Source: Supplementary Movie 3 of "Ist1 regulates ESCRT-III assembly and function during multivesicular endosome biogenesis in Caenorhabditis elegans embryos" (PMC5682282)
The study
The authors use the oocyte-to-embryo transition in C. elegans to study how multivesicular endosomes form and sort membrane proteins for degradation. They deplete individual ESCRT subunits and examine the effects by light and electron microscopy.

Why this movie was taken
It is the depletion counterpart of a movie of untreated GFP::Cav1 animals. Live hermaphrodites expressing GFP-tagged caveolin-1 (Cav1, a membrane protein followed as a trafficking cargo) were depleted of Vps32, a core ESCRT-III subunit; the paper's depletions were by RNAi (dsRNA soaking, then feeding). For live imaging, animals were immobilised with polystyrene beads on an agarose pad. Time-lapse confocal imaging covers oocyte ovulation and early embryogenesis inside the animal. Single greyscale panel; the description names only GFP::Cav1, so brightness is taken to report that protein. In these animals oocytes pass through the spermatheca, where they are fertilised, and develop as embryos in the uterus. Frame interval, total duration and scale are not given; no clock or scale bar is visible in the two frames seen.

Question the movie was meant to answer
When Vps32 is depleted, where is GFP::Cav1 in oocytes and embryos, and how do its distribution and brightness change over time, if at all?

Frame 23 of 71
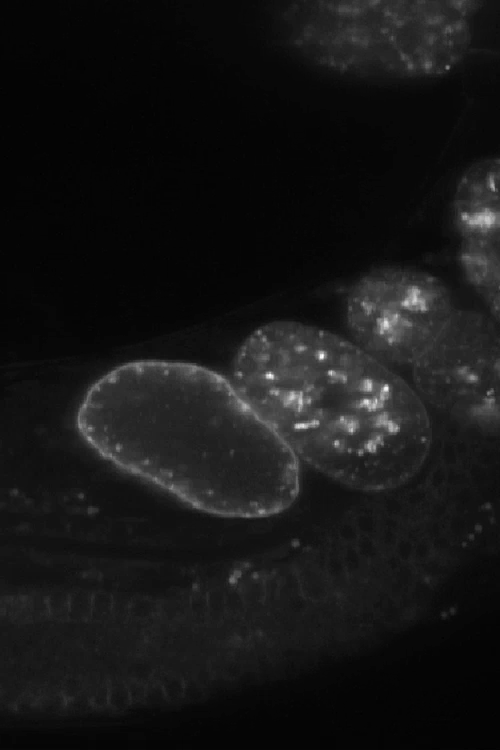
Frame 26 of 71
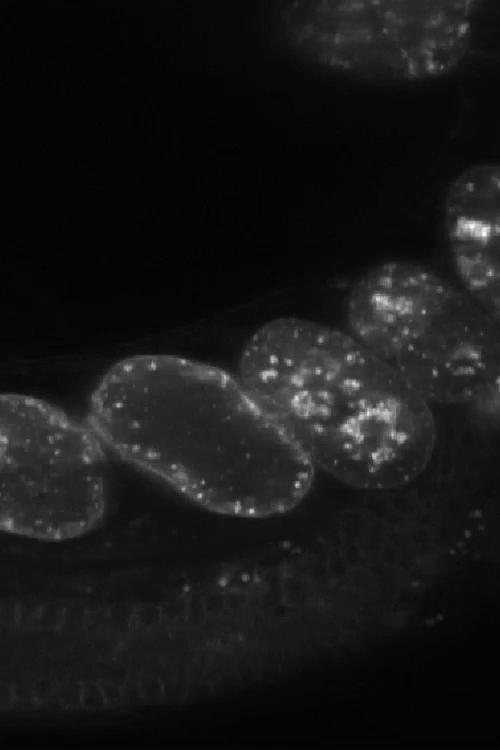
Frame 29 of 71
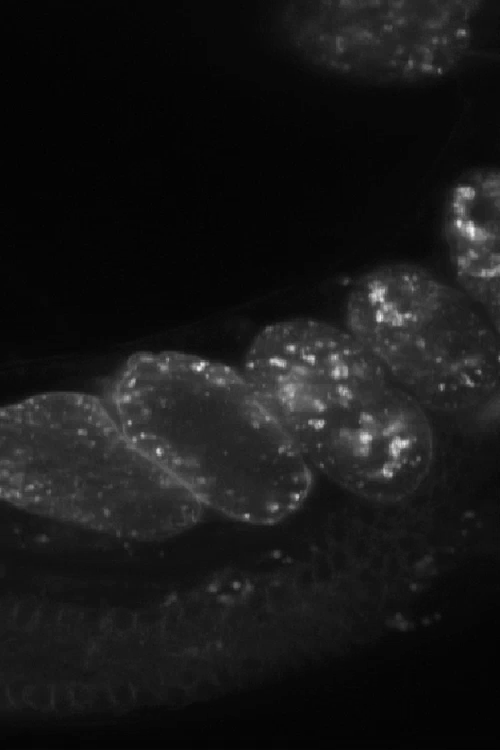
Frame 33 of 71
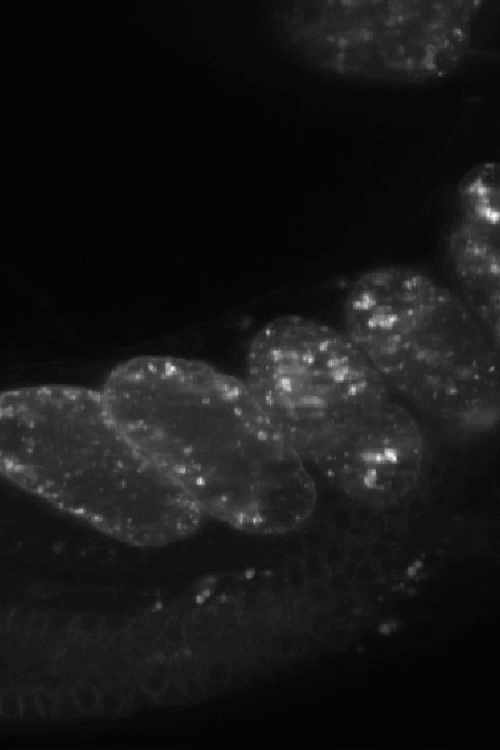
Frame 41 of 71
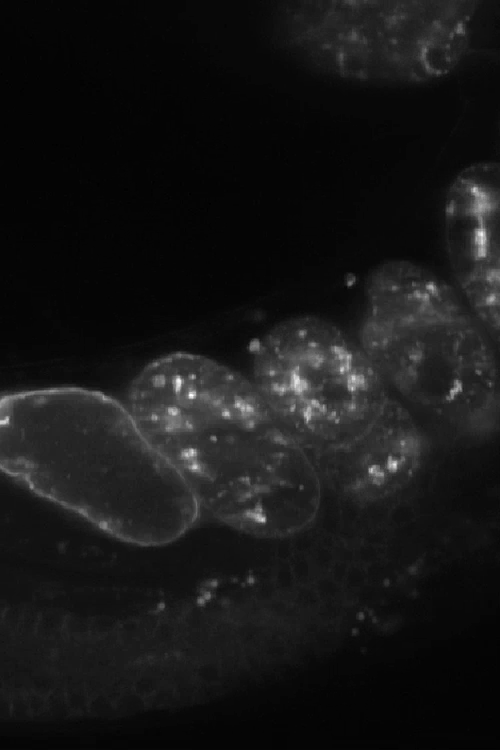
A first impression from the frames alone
Endosomes holding retained Cav1 gather more compactly in the probable posterior half and P1 cell. Seen: at frames 25-26 the far half holds the larger, hollow group. After the waist forms, the small far lobe has one compact cluster while the large lobe has scattered bodies and haze (frames 29-41). The following embryo repeats this at frames 52-53. Established: wild-type early endosomes are reported to be enriched anteriorly in zygotes. Inference: swollen ESCRT-deficient endosomes may respond differently to centrosome or dynein asymmetry, or be packed by the smaller cell. The repeat in two embryos strengthens it, but total Cav1 per half is not known.

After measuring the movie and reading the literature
Retained endosomes form a bar in P1
In two worm embryos lacking a protein-sorting factor, the bodies that keep an undegraded membrane protein gather into a group and then a slanted bar in the smaller daughter cell, possibly because they surround a dividing-cell pole that is known to flatten, which this movie cannot test.

The key test cannot be run: the movie has no centrosome, microtubule or DNA label, and no second movie shows live depleted embryos. The test of clustering beyond chance gave no support.

After fertilisation the worm zygote takes caveolin into endosomes and destroys it. Without Vps32 the protein stays visible, so the endosomes that hold it can be followed through the first division. The first reader saw them gather more tightly in the probable posterior half and in P1.

In 2 of 2 embryos followed, a group of bright bodies is visible in the posterior lobe. It stands apart before the furrow in one; in the other it appears with the furrow. Its absolute spread is smaller than that in AB in both at the named times. Corrected for cell size, P1 is tighter in 16-17 of 17 frames of embryo 1 but in 9 of 13 of embryo 2, with the reverse at frame 52 and at 57-61. The same bodies placed at random in P1 spread about as far, and at 57-61 less far. The hollow group beats shuffling at frame 25 only, with a score that also misses an obvious ring.

What repeats better is shape. In P1 the group becomes a bar two to nearly four times longer than wide, at 58-81 degrees from the long axis, in 5 of 5 measured frames (33-41) and 4 of 4 (57-63). At frame 45 of embryo 1 the elongated group points elsewhere.

My reading, about 50% likely, is that endosomes coat the spindle poles and follow the flattening posterior centrosome. Normal endosomes run to centrosomes and stay, and posterior centrosome material deforms along the short axis. The bar's slant and late persistence speak against a simple match. Packing in a small cell and focus remain live; a jump in posterior share from 0.29 to 0.67 in two frames suggests a plane change.

Normal endosomes favour the anterior aster. The control's posterior share was 0.01-0.23 from frame 138, against 0.29-0.67 around division here. That is one fading control beside glowing gut, and mean brightness still favours the anterior in depleted embryo 1. A side switch is untested.

The source paper reports retention; I found no anterior-posterior pattern in the text and figures examined. Its Fig. 3a shows compact groups without comment. The nearest work is PMC1876258. What is left as new is small: group and bar in two depleted embryos of one animal. A pole marker with z-stacks would decide; a bar away from the posterior centrosome would refute my reading.

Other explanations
1. Packing by the smaller cell, about 25%. For: spread matches random placement in the same mask, and size-corrected compactness fails in embryo 2. Against: group before the furrow at f25-26 in embryo 1; similar bar orientation in both embryos. 
2. Plane of focus, about 15%. For: single plane, P1 haze at f43, posterior share jumps 0.29 to 0.67 within two frames in embryo 2. Against: same sequence in two embryos. 
3. A response specific to ESCRT loss, about 10%. For: wild-type endosomes favour the anterior aster; posterior share in the one control is 0.01-0.23 at f138-195 against 0.29-0.67 at f24-35 and f48-57 here. Against: one control embryo, signal fading, gut glow beside it; total amounts unknown; mean brightness stays lower in the posterior of embryo 1, so some anterior bias remains; the share in depleted embryos also swings widely (0.11 at f19).

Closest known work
PMC1876258 (opened, passages), the nearest: normal early endosomes cluster at zygote centrosomes, enriched anteriorly and on the anterior-most aster. Same: pole clustering. Differs: normal embryos, anterior side favoured. Left as new: a possible group and bar of undegraded cargo in P1 of 2 depleted embryos. 
PMC5829501 (opened): posterior pericentriolar material deforms along the short axis. Same: stage and rough geometry. Differs: centrosome protein. 
PMC13643532 (opened): posterior centrosome flattening in telophase. Differs likewise. 
PMC5552355 (opened): dynactin-dependent endosome runs to centrosomes before mitosis. Differs: no ESCRT loss. 
PMC1978536 (not opened; search opening only): ESCRT-I in receptor downregulation.

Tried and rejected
First ring script gave no output; the rewritten score missed the visible AB ring, so it is not relied on. Random placement gave no support. Control as a clustering test rejected because Cav1 is nearly gone. Other embryos at f1-3 and f67-71 were seen but leave the plane or the movie too early to score. On re-checking, I corrected the first draft: bar angle is 58-81 degrees from the long axis, not 75-90, and mean P spread is 0.40-0.50.

